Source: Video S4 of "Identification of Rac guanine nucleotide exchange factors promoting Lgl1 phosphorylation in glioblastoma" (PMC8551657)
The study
The authors use CRISPR/Cas9 to knock out PREX1, an activator of the small GTPase Rac, in glioblastoma cells isolated from patients, and examine Lgl1 phosphorylation, cell shape, movement and differentiation state.

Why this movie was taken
It belongs to a set filming the parental PriGO8A cells (Video S1) and three PREX1-knockout populations (clones 4, 6 and 18). This one is 8A/clone 18, which has no detectable wild-type PREX1 allele or PREX1 protein and may be a mixture of cells with different PREX1 mutations. Single panel, live phase contrast, 10x objective, no fluorescent marker; grey levels and bright halos are optical and report no molecule. Cells are on laminin-coated dishes at 37 °C. No clock or scale bar is visible in the frames supplied. The methods state one image every 10 min for 90 min, but the file has about 30 distinct images, so the true interval or duration is uncertain.

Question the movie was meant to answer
What shape do these PREX1-knockout cells have, and how do their edges, extensions and positions change over time?

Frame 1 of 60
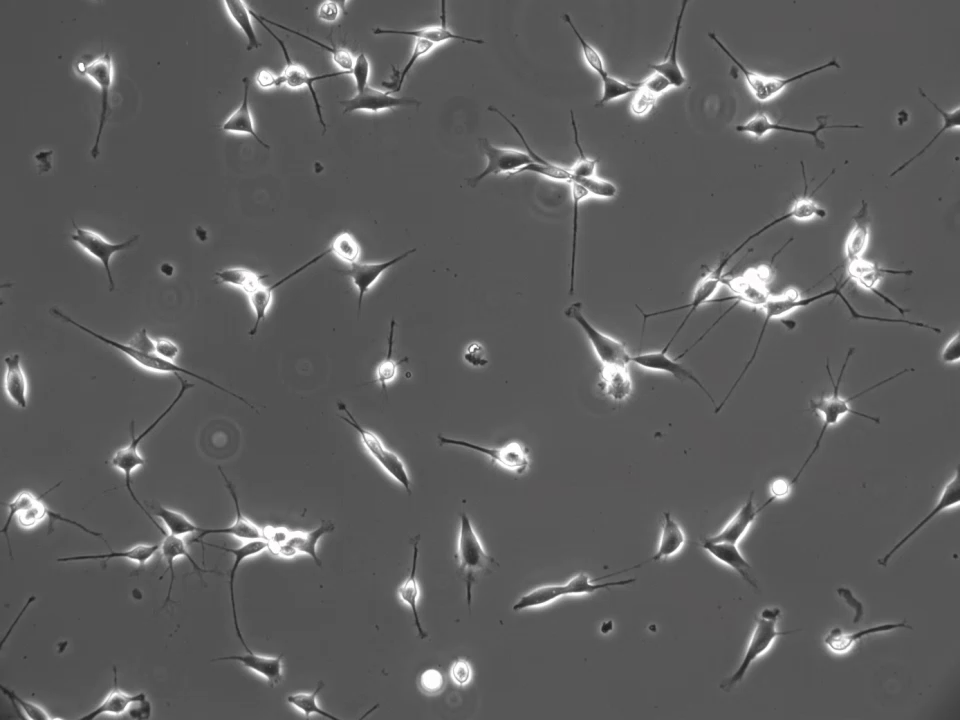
These are patient-derived glioblastoma cells, without detectable PREX1 protein, attached to laminin, which they grip mainly through integrins. In motile cells generally, Rac-GTP drives branched actin assembly through WAVE and Arp2/3, pushing out broad lamellipodia, while Rho-driven actomyosin contraction pulls in the rear and microtubules support long processes. PREX1 is one of several exchange factors that load Rac with GTP, typically downstream of PIP3 and Gβγ. Its loss should therefore lower Rac activity without necessarily abolishing it. The movie asks what shape and motility remain.

At the start, the cells are sparse, and many have a compact soma with one to several thin, straight processes, some several cell-body lengths long, giving bipolar, tripolar or stellate, almost neural-looking outlines. Several processes end in small knobs or modest flares, so protrusion is probably concentrated at the tips; few cells show a wide, fan-like front. Other cells are spindle-shaped, and some touch neighbours or sit in small clusters, so the population is mixed, perhaps partly reflecting different mutations. A few rounded, bright cells are weakly spread, and could be dividing, detaching or dying. One still frame cannot show whether processes are growing or retracting, and without the parental movie alongside, this shape cannot yet be assigned to PREX1 loss.

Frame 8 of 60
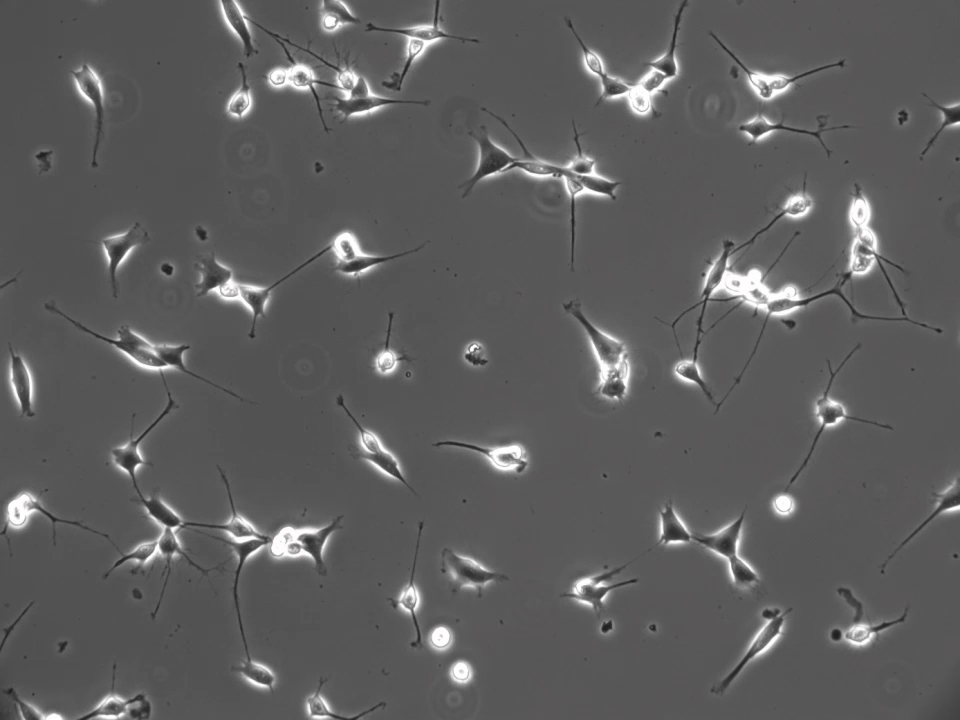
The cells are remodelling their shape faster than most of them travel: many somata stay within a body length, while processes and edges are rebuilt. The stellate cell beside a round neighbour loses its longest side process but keeps its branched upper arm and long lower arm. Two overlapping elongated cells draw together into a compact, forked clump, and a triangular cell nearly rounds. These shortenings probably combine adhesion release with Rho-driven actomyosin contraction. Long bipolar processes elsewhere persist, consistent with microtubule support.

One cell already does more than reshape. The spindle below the right-hand cluster lets go of its neighbour, and its soma rounds and slides about one soma width into the process it already held out on the far side.

Spreading occurs too. A slender spindle turns and widens with a ragged margin, and a cell in the upper central cluster flattens into a broad triangle. Protrusion is therefore not confined to process tips: some cells still make sheet-like edges, which would fit residual Rac activation by other exchange factors. Contacts are also labile, as a separate cell joins an adjacent pair. This is one recorded step, ten minutes at the stated interval.

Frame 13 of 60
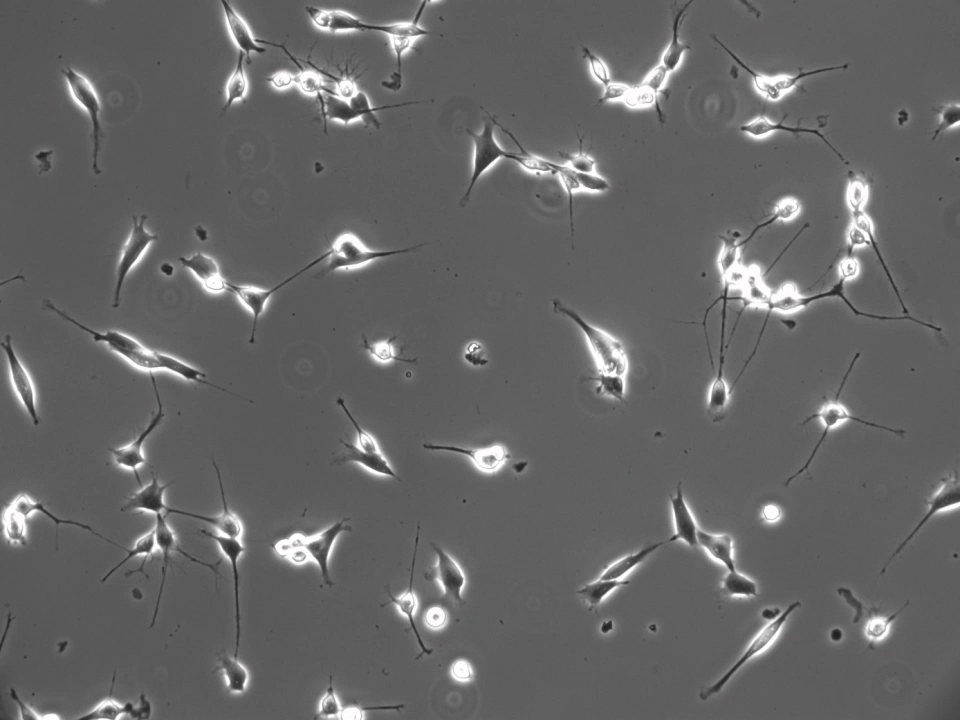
Some somata keep advancing along processes the cells had already laid down, so reshaping and travel are linked. Below the right-hand cluster, the cell that left its neighbour has slid fully into its lower process, leaving a short, blunt front and a straight trailing strand to the cluster. This resembles the two-step movement of migrating neurons, in which the leading process extends first and actomyosin and dynein then help bring the nucleus and soma forward (PMC7490296); whether the same motors act here is not shown.

The compact forked clump resolves into its two elongated cells, one now joined to the neighbouring trio where only a fine strand ran before.

Retraction continues: the trio's middle cell loses its long arm, and a small cell swaps its upright process for short spikes. Two broader cells narrow into spindles, so their sheet-like edges were short-lived. The tripolar cell keeps its arms. All this appears in one recorded step, so its order is unresolved.

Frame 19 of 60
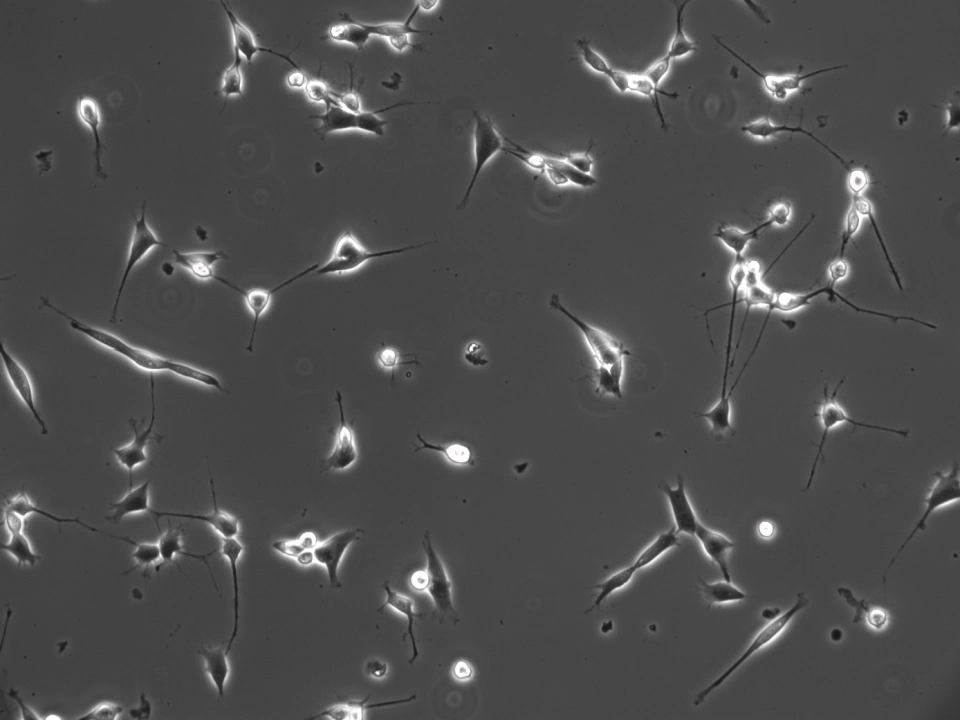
Cell bodies keep advancing along pre-laid processes. The clearest case is the isolated cell with a single leading process: its soma moves more than one cell diameter toward the tip, away from stationary debris, while the tip edges forward about a quarter as far and forks. The process therefore shortens because the soma catches up, as in the two-step movement described earlier. The forked tip probably reflects actin-driven exploration, perhaps through residual Rac or Cdc42. The upper-left cell does the same: its soma rounds and moves most of a width into its long process, whose tip advances slightly and flares, so this process leads rather than trails.

True retraction happens too. The tripolar cell withdraws its upper arm into short spikes but keeps the other two, so adhesion and contraction seem to be controlled arm by arm. A bipolar cell loses its long upper process and thickens.

Neighbours also realign: the two cells beside the trio now lie end to end, as if they had slid past each other. A loose, round cell shifts until it rests against a spread neighbour; weak attachment or drift could explain that.

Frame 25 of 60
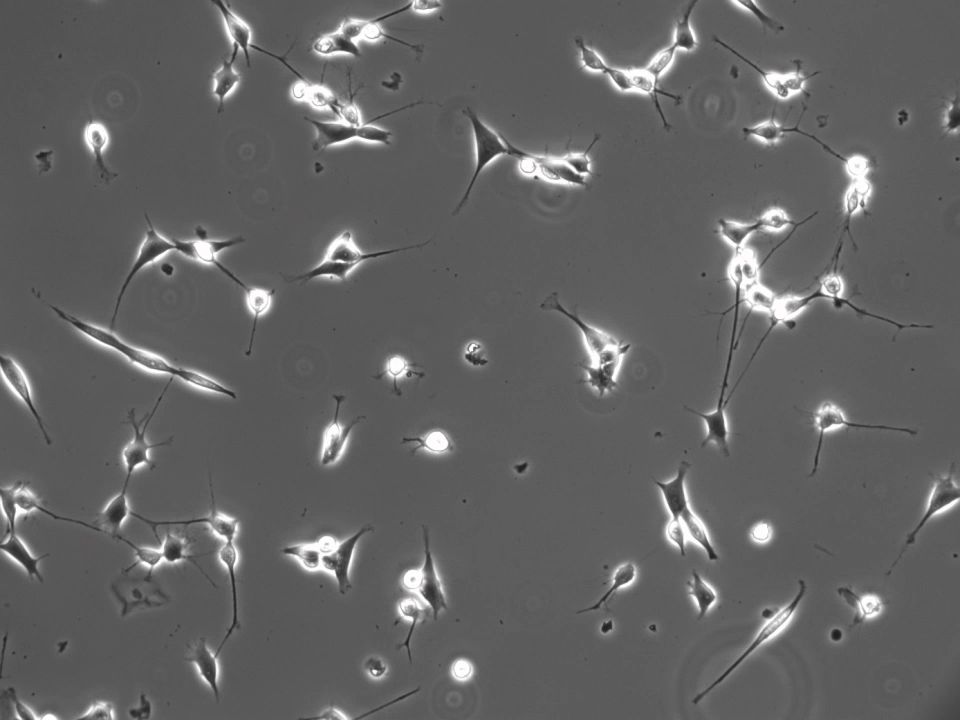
Single-process cells keep hauling their somata toward slower-moving tips. The isolated forked-tip cell has advanced nearly another soma width, while its tip gained less ground, so the process is now short. In the upper-left cell, the soma slides farther down its leading process, and the far end stays nearly in place and flares.

Other arms are withdrawn selectively. The cell bridging two neighbours reduces one of its three arms to a stub and rounds up but keeps the other two, and a cell at the right loses its long straight arm. Local adhesion release with actomyosin contraction probably explains both.

Contacts are equally temporary. The trio and adjoining pair break apart: two somata gather beneath the upper cell and two cells become free. The cells thus remain motile without detectable PREX1, mostly through narrow processes. Parental cells filmed the same way (Video S1) have fewer thin processes and more broad, angular bodies with ragged edges, so the narrow habit goes with PREX1 loss in these fields.

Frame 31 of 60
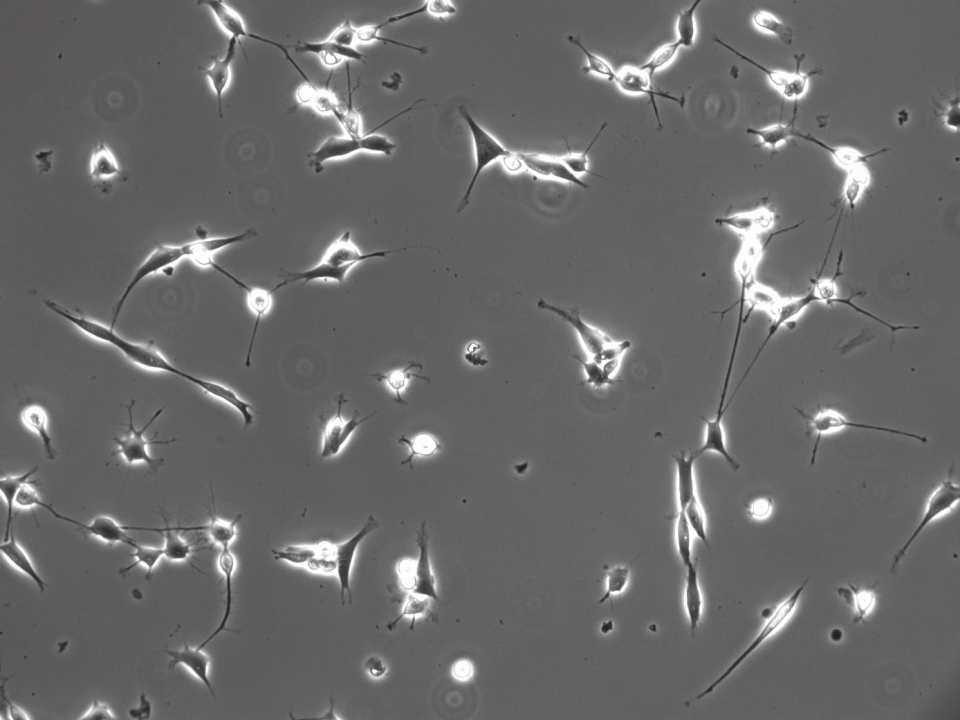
Several cells complete a stroke of soma advance. The upper-left cell's body reaches its tip, which barely moved, leaving a compact cell with almost no leading process; net progress now needs a new extension. At the left edge, a spindle slides its soma more than a cell width along its process and rounds up behind a tip that gains little ground. Actomyosin behind or around the nucleus probably drives both.

Protrusion continues too: in the long three-cell chain, the outermost cell pushes its front and body outward, stretching the junction into a thin neck while the chain's far end holds. A bright, rounded cell at the right elongates and sends out a new process, so rounding can be reversible. The loose round cell that came to rest against a spread neighbour now has a two-lobed outline, as in cytokinesis, but no chromosomes are visible, so division is only possible.

The small tadpole-shaped cell differs: its tip is pulled back while its soma moves little, indicating true retraction. Contacts turn over: the spiky stellate cell loses both connecting strands, while a free cell narrows and joins the lower end of a neighbouring group. Fronts remain mostly narrow.

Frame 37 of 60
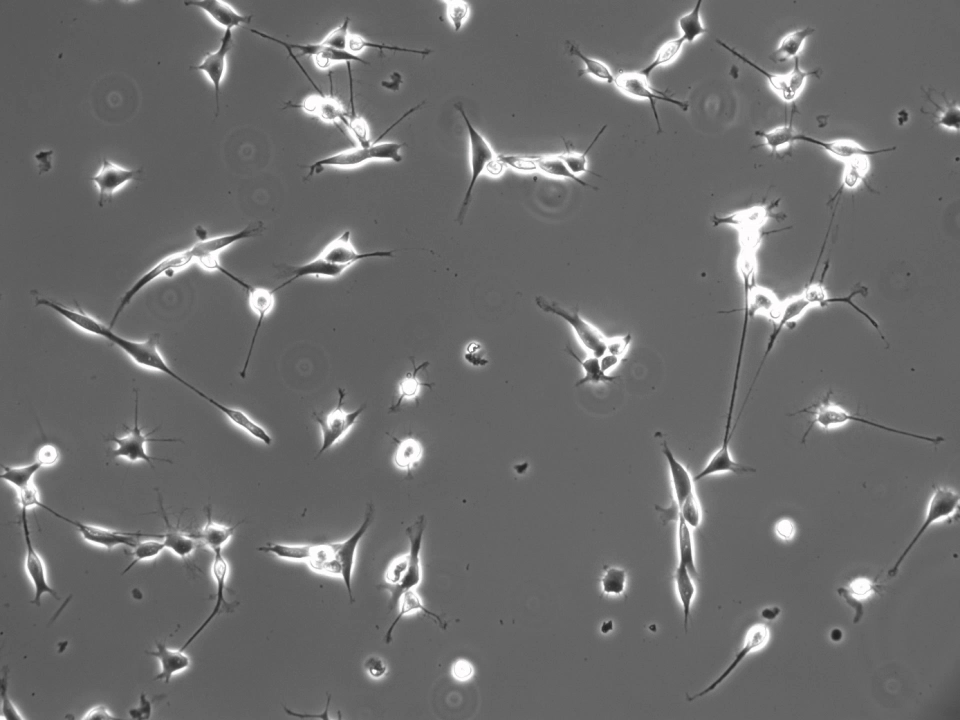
Cells that finish a soma stroke now round up or explore anew. The left-edge spindle's body reaches its former tip and rounds against a neighbouring group, its leading process gone; the isolated single-process cell likewise ends as a nearly round body where its forked tip had been. The upper-left cell instead grows short protrusions in several directions, probably testing for a new polarity axis. The long spindle at the lower right withdraws its rear process, rounds its soma and brings it more than a width closer to a front tip that stays anchored, so adhesion release and actomyosin contraction probably dominate at one end.

The outermost cell of the three-cell chain keeps moving outward, stretching its link into a much longer strand as its flared front narrows. The middle cell raises a small ruffle, so sheet-like protrusion persists locally. In the lower central group, the formerly round, two-lobed body flattens along its neighbour, so a loosely attached cell can spread again, whether or not it divided.

The spiky stellate cell extends one arm and shortens another while its soma barely moves: active protrusion need not produce travel. At the top, one cell loses its connecting strand, while the recently re-elongated cell meets its neighbour.

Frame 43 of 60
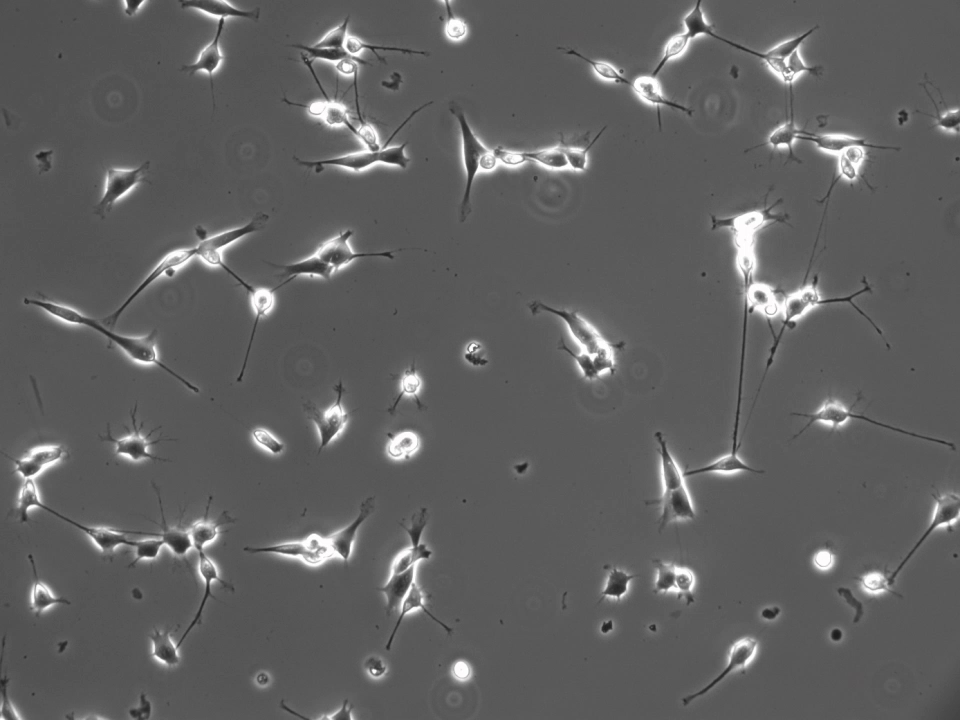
Several cell chains part, and the freed cells shorten, as expected if the links had been carrying tension. In the three-cell chain, the stretched link breaks: the outward-moving cell shrinks into a short spindle near its former front, while its partner's strand is much shorter, leaving only a faint trace across the gap. The long lower-right column splits too, its lower two cells collapsing into compact, spiky bodies and the upper two remaining as a wedge. Actomyosin contraction probably overcame weak cell-cell contacts and rear adhesions, though the moment of rupture was not captured, and active retraction after release would look the same. Outward movement therefore did not secure a lasting elongated shape.

Polarity also recovers. The upper-left cell, previously exploring in several directions, spreads into a broader spindle, supporting a search for a new axis. The lower-right single-process cell advances its soma about one width toward an anchored tip. At the top, a free process reaches a neighbour, so contacts form as well as break.

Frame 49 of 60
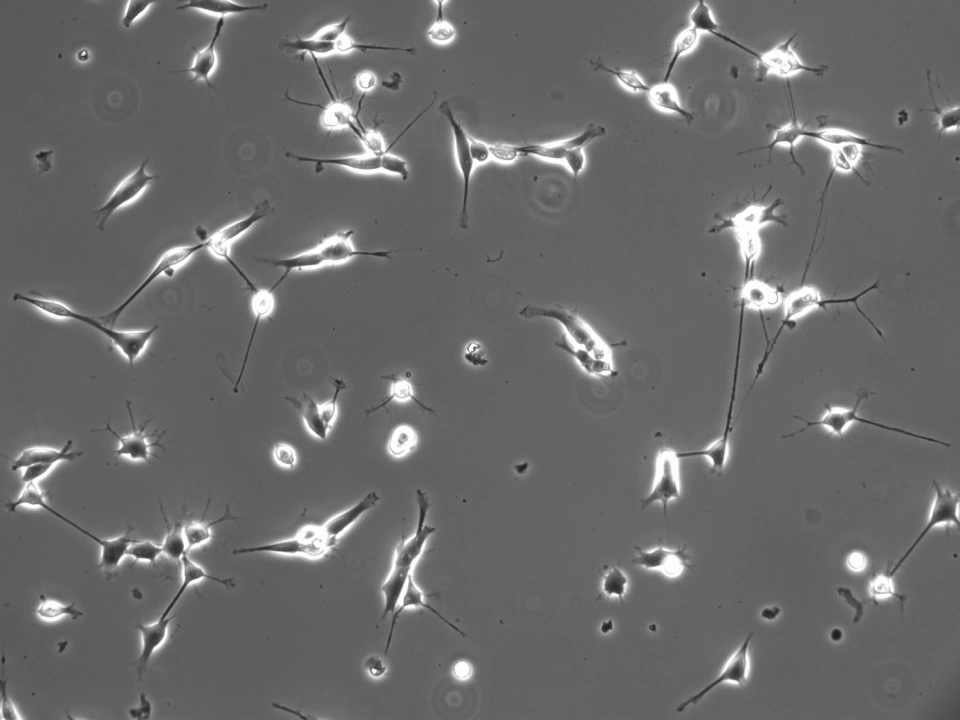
The broken cell chain finishes relaxing: the partner cell draws its remaining strand fully into a compact triangular body, and the freed outward cell goes from short spindle to nearly round. With the link gone, actomyosin contraction probably outweighs the remaining tip adhesion. Rounding also lets the outward cell slip a little farther, so active travel or weak attachment could explain its shift.

Elsewhere, cells rebuild an axis. The upper-left cell narrows from a broad spindle into a bipolar one, so its exploratory phase has resolved. The blunt cell beneath the lower-left chain stretches out a second, opposite process. A small bright cell near the centre lengthens two splayed legs while its soma stays rounded, so process growth does not require a flattened body.

Cell bodies also follow fine processes: at the end of the upper central row, one thin arm becomes a thick, flared extension, probably as cytoplasm moves in. The lower-right single-process cell advances most of another soma width and flattens, leaving a tapered rear. Narrow, polarised shapes still dominate.

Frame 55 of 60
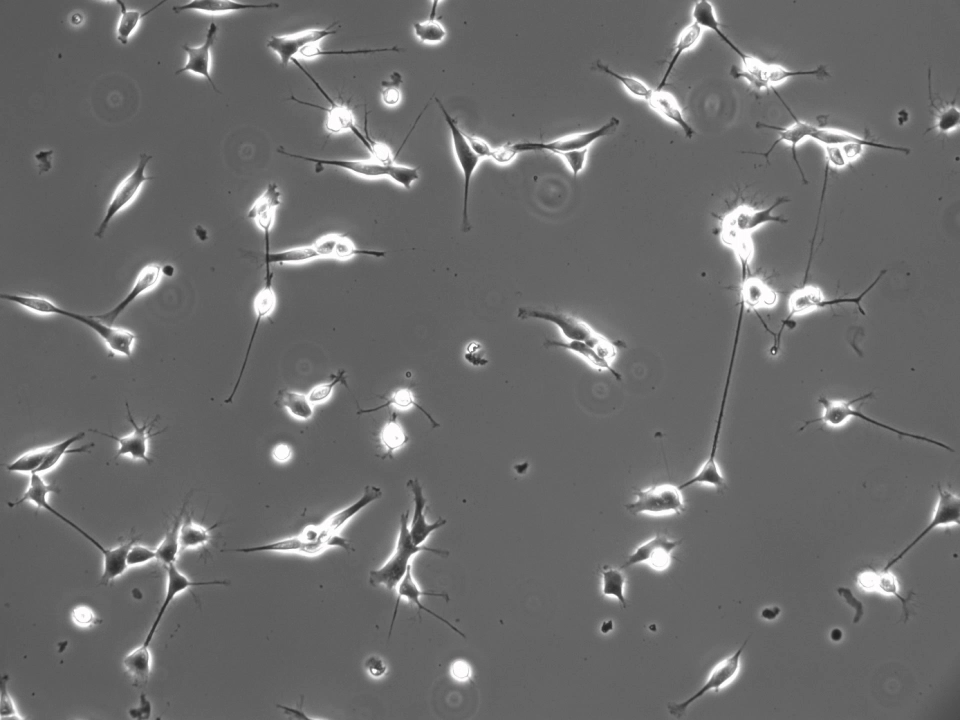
Another cell chain breaks, and its two freed neighbours respond differently. At the upper left, the upper cell draws its soma up to its flared tip and rounds there, while the tip gains only a little ground. Its strand to the round cell below swings upright yet stays straight, so that contact probably bears tension. The lower cell shortens from its freed end toward its broad, anchored process, consistent with actomyosin contraction once the link failed.

The cell beneath the lower-left chain moves its soma into the opposite process it had just extended, lengthening the strand behind it. The lower-right single-process cell also keeps advancing toward its tip.

Adhesion is still controlled branch by branch. The forked-arm cell beside the right column pulls back one fork and its long lower process, but its other fork persists. In the lower central column, a cell broadens into a wide body, so some sheet-like spreading remains without detectable PREX1. A small lower-left cell rounds up; whether it is detaching or dividing cannot be told.

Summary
Glioblastoma cells without detectable PREX1 remain adherent and motile on laminin. Many move by extending narrow processes, holding the tips and drawing the soma along. Actomyosin probably drives soma advance and withdrawal, with microtubules supporting the long arms.

Cells start mostly bipolar, tripolar or stellate (frame 1), and by frame 8 most reshape more than they travel. Soma advance along existing processes begins by frame 8 and recurs through frame 55. The upper-left cell shows the fullest sequence: its soma reaches its tip (31), puts out short protrusions (37), broadens (43) and becomes bipolar (49–55). Other arms retract individually (19–25). Contacts form and break throughout; at frame 43 chains part and freed cells shorten, consistent with tension. A loose round cell becomes two-lobed (31), possibly dividing, and flattens (37). Small sheet-like edges persist but rarely dominate.

The file holds ten distinct images, exactly what one every 10 min for 90 min gives. On that basis the upper-left and isolated single-process cells each carry their soma about three to four soma widths in 50 min. No scale bar is shown. Rac, actin and myosin activity are inferred, not imaged.

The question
The movie answers the descriptive question clearly. Most cells have compact or spindle-shaped bodies with narrow, often long processes (frames 1, 13, 31, 55). Edges form spikes, knobs, small flares and occasional broader sheets (8, 37, 55). Extensions grow, fork and retract selectively (8, 19–25, 49), and somata often advance by about a soma width per image (8–31), while some cells barely travel.

Beside the parent (Video S1), the difference is mainly shape. Thin-process length per cell-covered area is about three times higher here, and about four times higher in clones 4 and 6 (Videos S2 and S3), while parental cells are broader and more angular. Soma advance and chain breakage are not unique to the knockout: parental cells show both. Narrow protrusions fit reduced Rac activity, but each population is one field and Rac is not measured. Speed was not compared; in earlier work, PREX1 or Rac1 knockdown slowed PriGO8A cells (PMC5352422). PREX1 rescue would test cause.

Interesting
1. Soma advance resembles two-step neuronal migration (PMC7490296): the tip holds or creeps while the body catches up (frames 8–31). Process extension and soma transport may be separately controlled. I am confident of the movement, not the mechanism. Test: image labelled nuclei, centrosomes and myosin II, with blebbistatin.

2. Protrusion can be uncoupled from travel. The spiky stellate cell at the left remakes its arms yet stays within about a body length (1–55), whereas the upper-left cell switches among several shapes. Shape may therefore be a reversible state, not solely genotype. Confidence is moderate, based on few cells. Test: track single-cell subclones with a Rac/Rho biosensor.

3. Some intercellular strands endure while others fail. One long strand from the right-hand cluster nearly doubles in length and persists (13–55), while a finer strand to the same cell is gone by 55 and the left chain breaks by 43. Durable strands might resemble glioblastoma tumour microtubes, long protrusions that connect cells (PMC12916726), but this is speculative. Test: laser cutting for tension, dye transfer, and connexin and cadherin staining.

